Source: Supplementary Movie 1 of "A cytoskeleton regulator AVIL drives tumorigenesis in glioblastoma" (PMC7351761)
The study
The authors study advillin (AVIL), a member of the villin/gelsolin family of actin-regulatory proteins, in human glioblastoma. They lower or raise its level in cultured cells and test what this does to the cells.

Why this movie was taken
It follows individual cells of the human glioblastoma line A172 on a culture dish, as a test of cell movement alongside wound-healing and transwell assays. Left panel (siCT): cells given control siRNA (siGL2). Right panel (siAVIL): cells given siRNA against AVIL. The grey image is transmitted light; the magenta signal is taken to be SiR-DNA, the far-red DNA dye added 2 h before imaging (the paper does not state its display colour). Thin coloured lines are tracks of single cells, made semi-automatically from the DNA signal with TrackMate in ImageJ; the meaning of the line colours is not stated. Epifluorescence microscope, 37 °C, one image every 20 min for 24 h. The printed clock (h:min) starts at 00:00, which is 24 h after transfection, and ends at 24:00. Scale bar 100 µm.

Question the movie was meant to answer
Does lowering AVIL change how A172 cells move over 24 h, compared with control siRNA?

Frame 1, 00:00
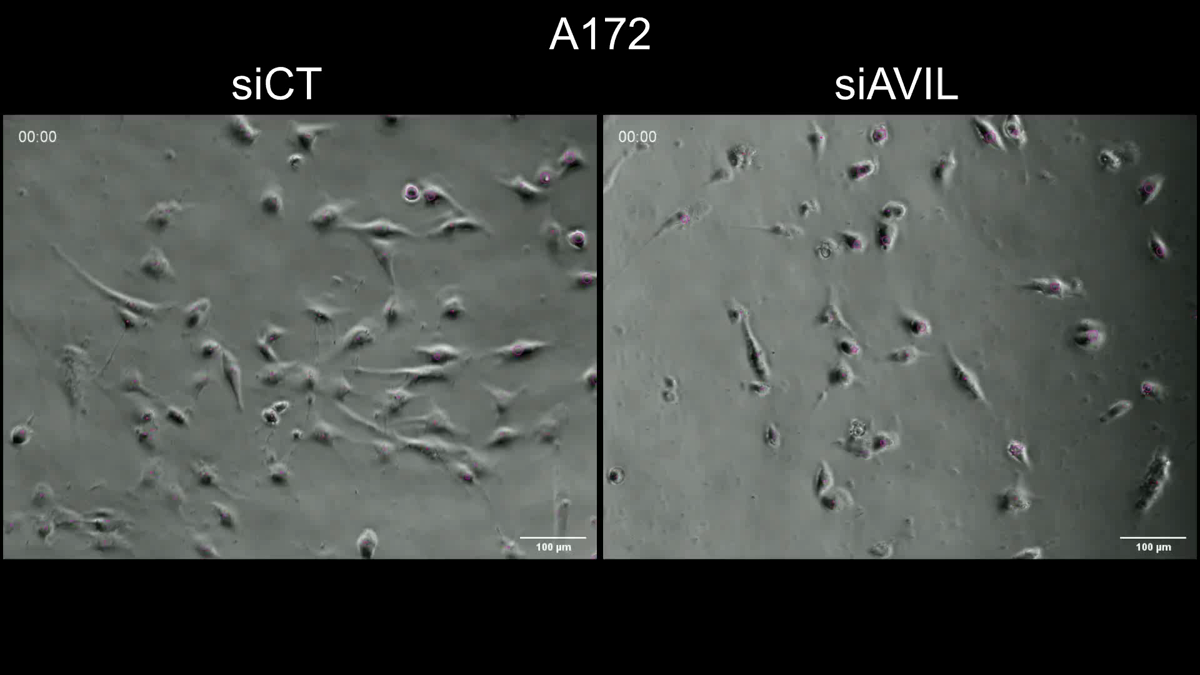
A172 glioblastoma cells crawl as single cells on the dish. In cells of this type, actin polymerisation pushes out a protrusion, integrin adhesions grip the substrate, and myosin contraction pulls the nucleus and rear forward. Advillin belongs to the villin/gelsolin family, whose members bind, cap, sever or bundle actin filaments, so losing it could disturb protrusion or polarity. The SiR-DNA signal marks nuclei, and following them reports how far each cell body travels, though not what its edges do.

One frame cannot show movement, and no track has built up yet. Control cells are mostly well attached: many are spindle-shaped or triangular, some with long tapering processes that reach neighbours, and thin threads near some cells are probably retraction fibres left by earlier movement. A few are round and bright, either dividing or loosely attached; chromosomes are not resolved well enough to tell.

The siAVIL cells, already 24 h past transfection, are sparser, and more look compact or granular, although several remain elongated. Knockdown may already have reduced growth, survival or spreading, but uneven seeding or choice of field could also explain this. The difference matters because crowding itself alters migration, through contacts and free space.

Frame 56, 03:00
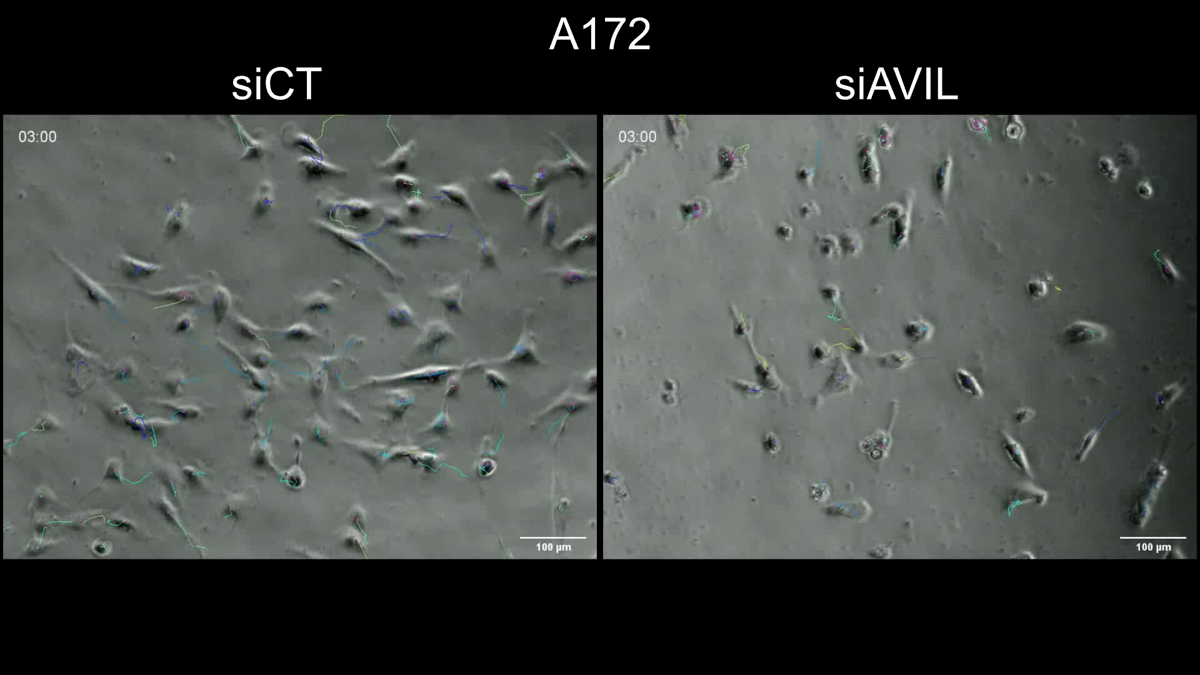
The control cells are now visibly crawling and dividing. Many have travelled tens of micrometres in 3 h along bent tracks, extending, shortening and re-pointing their processes as they go, which fits repeated cycles of protrusion and rear retraction without a lasting direction. Several round cells became touching pairs within 20 to 40 min, and some pairs then flattened and moved apart. So at least some of the round cells noted earlier were in mitosis, when adhesions are largely dismantled and later rebuilt.

The siAVIL cells split between survivors and collapses. One central cell rounds by 00:40 to 01:00, is two apposed bodies at 01:20, and its daughters elongate and pull apart by about 03:00, so mitosis, re-adhesion and crawling are all still possible. Yet at least four other cells contract abruptly into rough, bubbly bodies, at about 00:40, 01:20, 02:00 and 03:00, and none has re-spread or divided; a long spindle cell also shortens at 03:00. Weakened adhesion, unbalanced contraction or early death could each cause this, and no comparable run of collapses is evident among the controls. Fewer tracks partly reflect fewer cells and patchy SiR-DNA signal, so it is too early to call migration slower.

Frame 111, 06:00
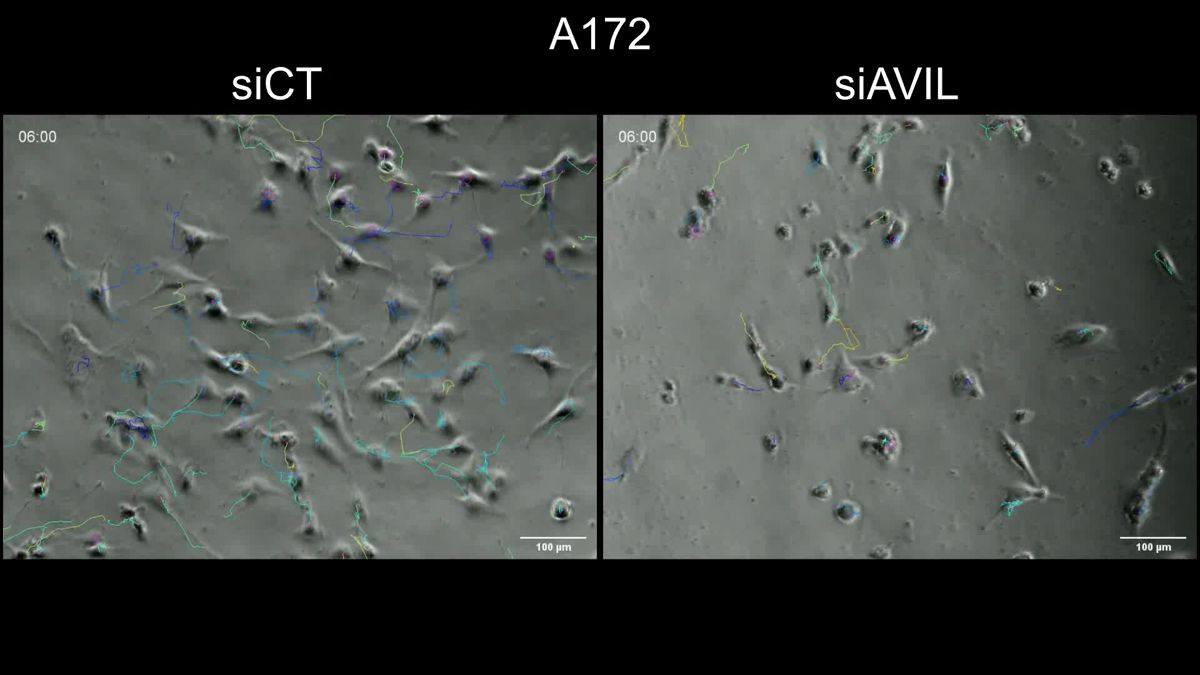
The control cells keep their cycle of crawling, rounding for mitosis and re-adhering. Near the upper edge, a spread cell rounded by 05:00 and was a touching pair by 06:00; another cell further down did the same and its pair is already darker, so probably flattening. Between divisions, cells lengthen, shorten and re-aim their processes, so their tracks bend rather than persist.

The siAVIL cells are splitting more clearly into movers and non-movers. One travelled roughly 80 µm, met a neighbour by about 04:00 and stayed with it; the upper daughter of the early division crawled about 90 µm by 05:00 to join another pair; and a cell near the right edge reversed and ran back toward its neighbour. Protrusion, traction and rear retraction therefore still work in some cells, perhaps because knockdown is uneven or other actin regulators compensate. Others stay elongated yet barely shift, so spreading alone does not produce travel. One lower cell, fully rounded by about 04:40, remains a smooth single body at 06:00, longer than the control divisions took, which suggests mitotic delay or failing adhesion. The spindle cell that shortened at 03:00 is a low, granular body by 05:20 and does not re-extend. Such bodies that never move may be dying or dead and would lower any average speed.

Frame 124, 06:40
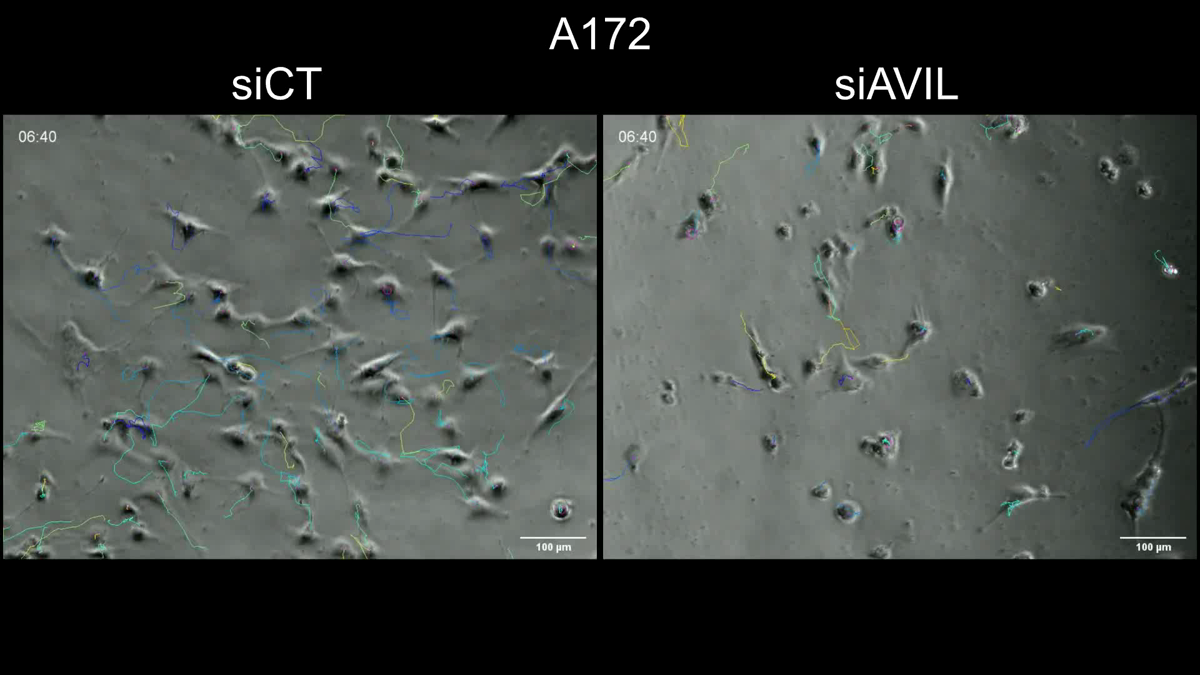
Two spread siAVIL cells lose their shape abruptly, which looks more like loss of viability or adhesion than a gradual slowing of crawling. One spindle cell in the lower right collapses into a rough, bubbly cluster by 06:20 and is a compact, lumpy body at 06:40. An elongated cell near the right edge contracts into a small bright body between 06:20 and 06:40. Blebbing of the first cell suggests myosin contraction pulling the membrane off a weakened cortex, as in apoptosis; mitotic rounding is usually smoother. The second could still be dividing or detaching. Whether advillin loss, transfection stress or dye and light toxicity is responsible cannot be told here. Most other siAVIL cells barely shift.

Control cells round up too, but productively: the upper pair loses its bright rims and re-spreads, and a round cell near the centre becomes a touching pair by 06:40, consistent with cytokinesis. Another control spindle cell shortens into a bright body by 06:20, its fate still open. Neighbours keep retracting and re-aiming their processes.

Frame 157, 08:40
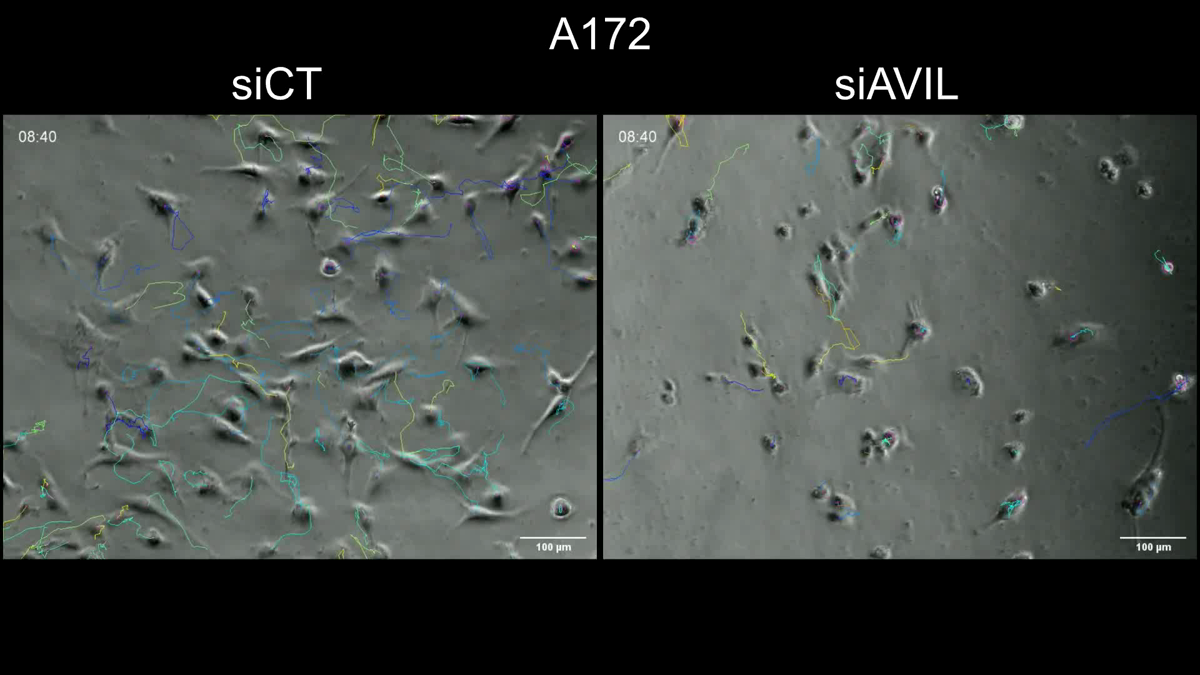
The control cells keep turning division back into motility. The central touching pair loses its bright rims by about 07:00 and re-spreads along the substrate, fitting rebuilt adhesions after cytokinesis. Nearby, a tapered cell pulls in its process and is a smooth sphere by 08:20 to 08:40, probably entering mitosis. Cells linked by a long process come apart, and many tracks lengthen. One lower-right control cell, however, stays round throughout, so stalled rounding is not unique to knockdown.

The siAVIL cells mostly lose extension without gaining distance. At the right edge, the neighbour of the long-travelled cell turns rough and bright at 07:20, and by 08:00 the two together form one rough, compact cluster. An upper spindle cell shortens into a bright-rimmed, blebbing body by 08:40. The two bodies that collapsed earlier remain small and unspread, which strengthens the case for death. But the lower cell that had been round since about 04:40 is two bodies at 07:20, and its daughters are beginning to spread by 08:40, so some siAVIL cells still complete cytokinesis, here after more than 2 h of rounding. Short tracks therefore probably mix weak crawling with rounding and cell loss.

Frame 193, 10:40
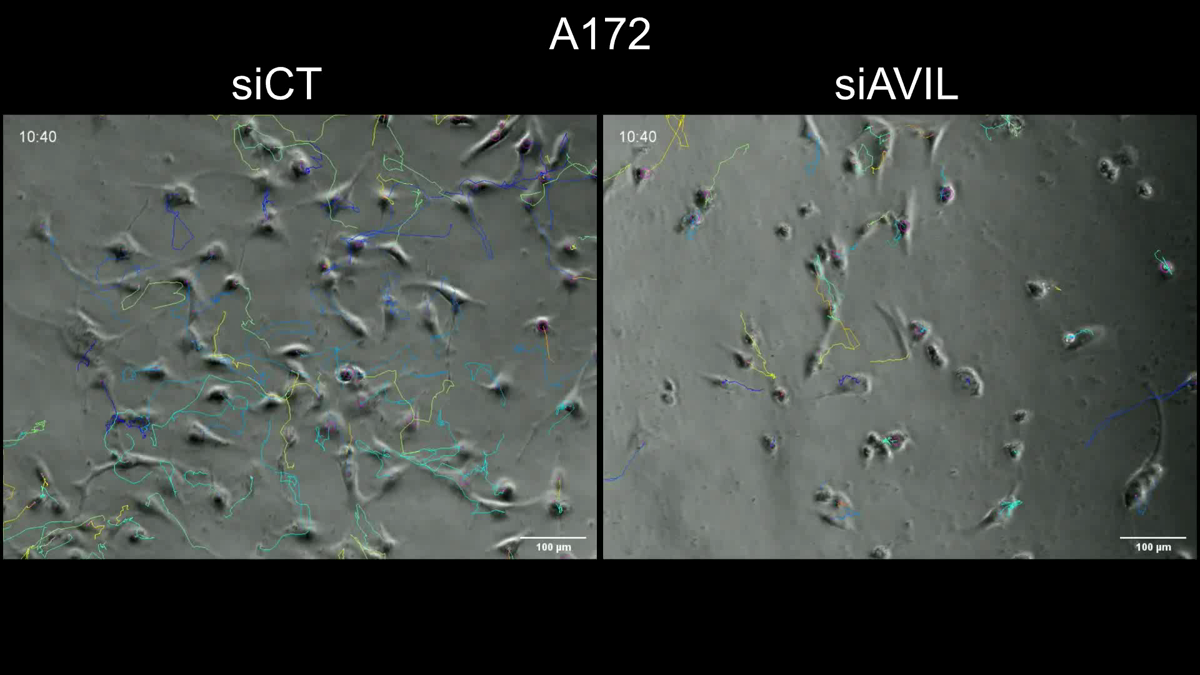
Control cells again turn rounding into two re-attached daughters. The smooth sphere near the centre is a touching pair by 09:00 and loses its bright rims by about 09:40, consistent with cytokinesis and rebuilt adhesions. The lower-right round cell, which I called stalled, becomes two apposed, flattening bodies by 09:40, so it was probably in slow mitosis. Another central cell rounds by 10:20 and remains so, while its neighbours keep re-aiming their processes and extending bent tracks.

Knockdown cells recover shape more than distance. The upper cell blebs until about 09:20 but is a smooth, compact cell again by 10:00, so its contraction was not terminal, and the lower daughters stay spread. The right-edge cluster, by contrast, stays rough as it slips toward the field boundary. A bright two-lobed body appears beside a central cell between 09:00 and 09:20, while neither neighbour changes, and then settles as an unspread oval; it is more likely a detached cell drifting in than a daughter. One upper-left cell crawls roughly 90 µm between 08:40 and 10:40, but the long-tailed right-edge cell hardly moves its body, perhaps because its adhesions are not releasing. Another right-side cell contracts by 10:40, its fate open. Weak translocation therefore is not explained by death alone.

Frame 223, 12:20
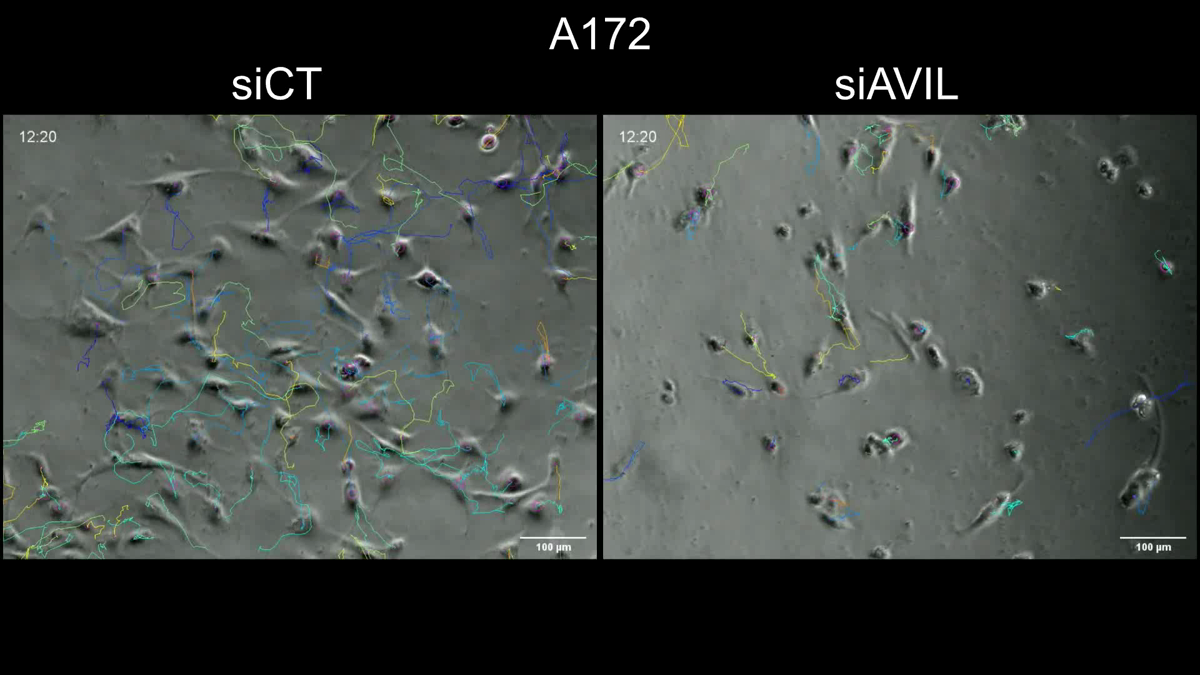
Control cells keep dismantling and remaking polarity: one near the right edge crawls up, turns around and retraces its path by 12:20, so its new front probably forms at the former rear. An upper-right spindle cell withdraws its processes and is a smooth sphere by 12:00, fitting mitotic rounding, while a central spindle cell shortens to a compact diamond. The round central cell becomes two-lobed by 11:20 but then turns lumpy and irregular rather than re-spreading, so it may be a blebbing division or a dying cell.

Among siAVIL cells, the right-side cell whose fate was open contracts into a rough, bubbly body at 11:20 to 11:40. By 12:00 the blebs are gone, but what remains is a small, irregular body well short of its former spread length, so it has probably deflated or shrunk rather than re-adhered. A granular body appears at 11:00 against the process of the long-tailed cell, just as the rough cells at the right edge, roughly 60 µm away, disappear. That is too abrupt for ordinary crawling, so it may be part of that cluster, detached and caught on the process. The upper cell that had blebbed is now angular and shifts slightly, a real recovery. One left-central cell travels roughly 50 µm, but most neighbours barely shift.

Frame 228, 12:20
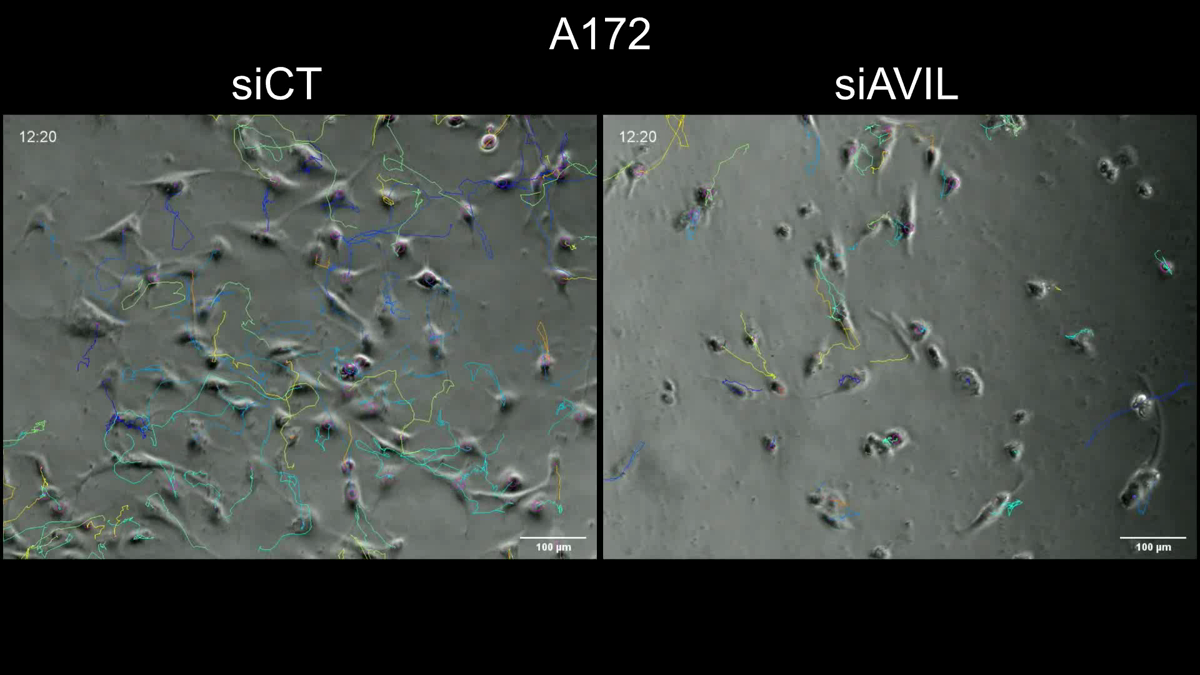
Neither population has had time to do anything: the clock still reads 12:20, so this is the same 20-min time point, and every control and siAVIL cell keeps its shape, position and track. The stillness therefore says nothing about paused crawling or stalled mitosis in either condition. The open cases stay open: the lumpy central control cell may be a blebbing division or dying, the upper-right control sphere has not yet shown whether it will divide, and the granular body at the tip of the long-tailed siAVIL cell is still unexplained. Whether they re-spread, split or stay compact at later time points will decide between these readings.

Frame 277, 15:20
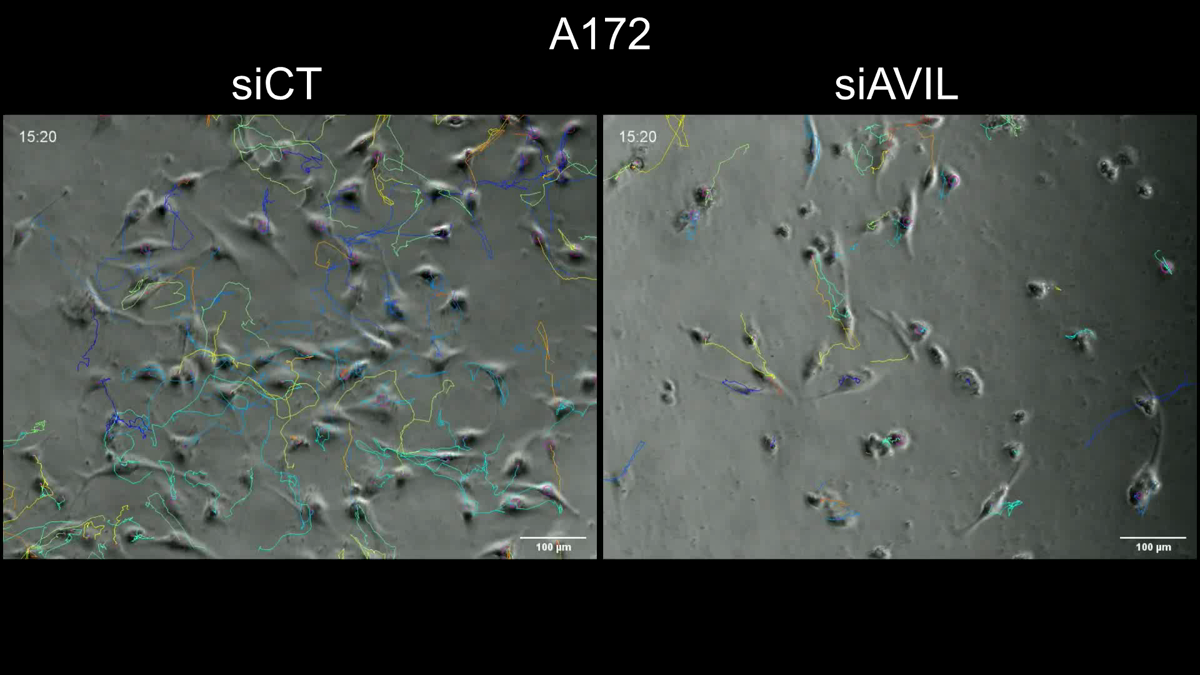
Control cells complete mitosis and return to crawling within this interval, settling three open cases. The upper-right sphere is two elongated daughters by 13:00, and they then move apart. The central diamond-shaped cell is a sphere by 12:40, is two bodies by 13:20, re-spreads from about 14:00 and has separated into two polarised cells by 15:20. That speed implies quick rebuilding of adhesions and protrusions. The lumpy central cell flattens by 14:00, so a blebbing division now looks likelier than death. Another upper-right cell rounds and pairs between 14:00 and 14:40.

Knockdown cells mainly change shape: a lower cell extends a long process toward its neighbour, and left-central cells stretch into spindles, yet most bodies barely shift. Protrusion therefore persists, and the weak step may be traction or rear release. One spindle cell does enter from the upper edge. The granular body by the long-tailed cell loses its bright rim and becomes a small, angular body that neither spreads nor moves, so it is held there, but nothing shows that it is alive. No clear siAVIL division appears, though with so few cells that is weak evidence.

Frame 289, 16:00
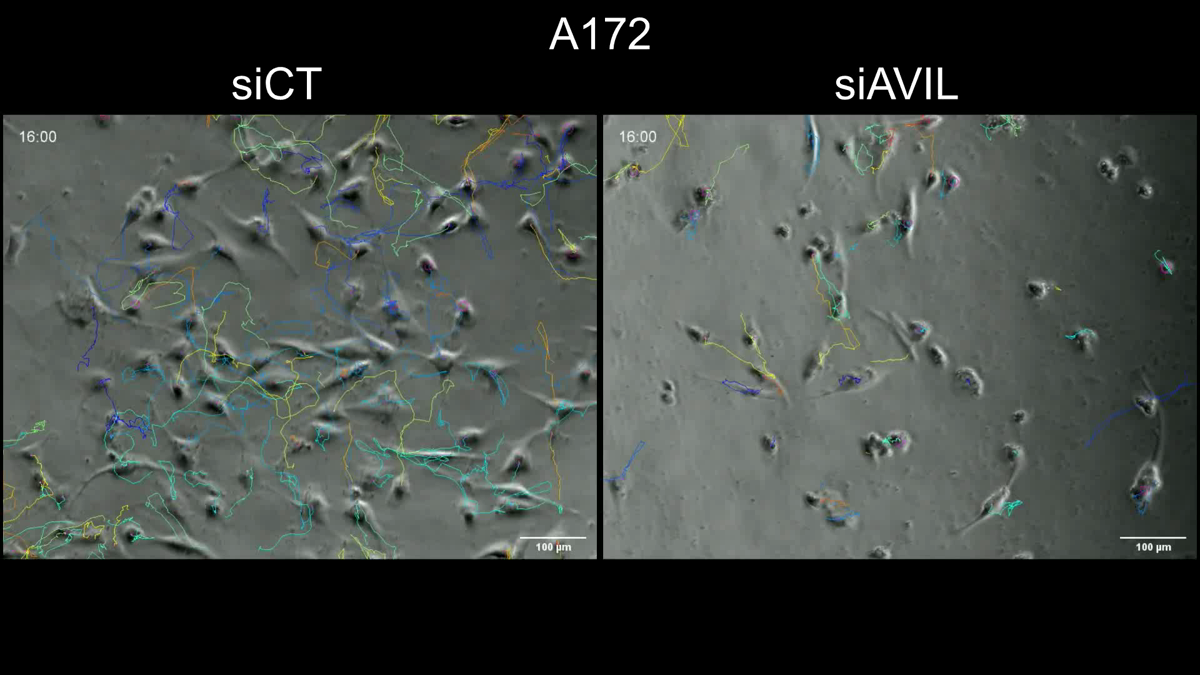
Control cells are using this stretch mainly to re-spread and reposition, with no clear new division. The two daughters of the formerly diamond-shaped central cell edge a little further apart. By 16:00 the lower one has lost much of its rim contrast, fitting a flatter, better attached body, while the upper one is compact again. Sisters therefore do not keep the same shape or adhesion. Above them, a compact bright cell draws out into a spindle by 15:40 and shifts slightly, probably as actin-driven protrusion and new adhesions restore a front and rear.

Among siAVIL cells, one central cell moves back by roughly 20 µm toward the neighbour above it, so traction and reversal still work in that cell. The long-tailed lower-right cell narrows its body but keeps its tail, consistent with contraction without rear release. Most others barely shift. Forty minutes is too short to compare speeds, but the mixture of a few movers and many near-stationary cells persists.

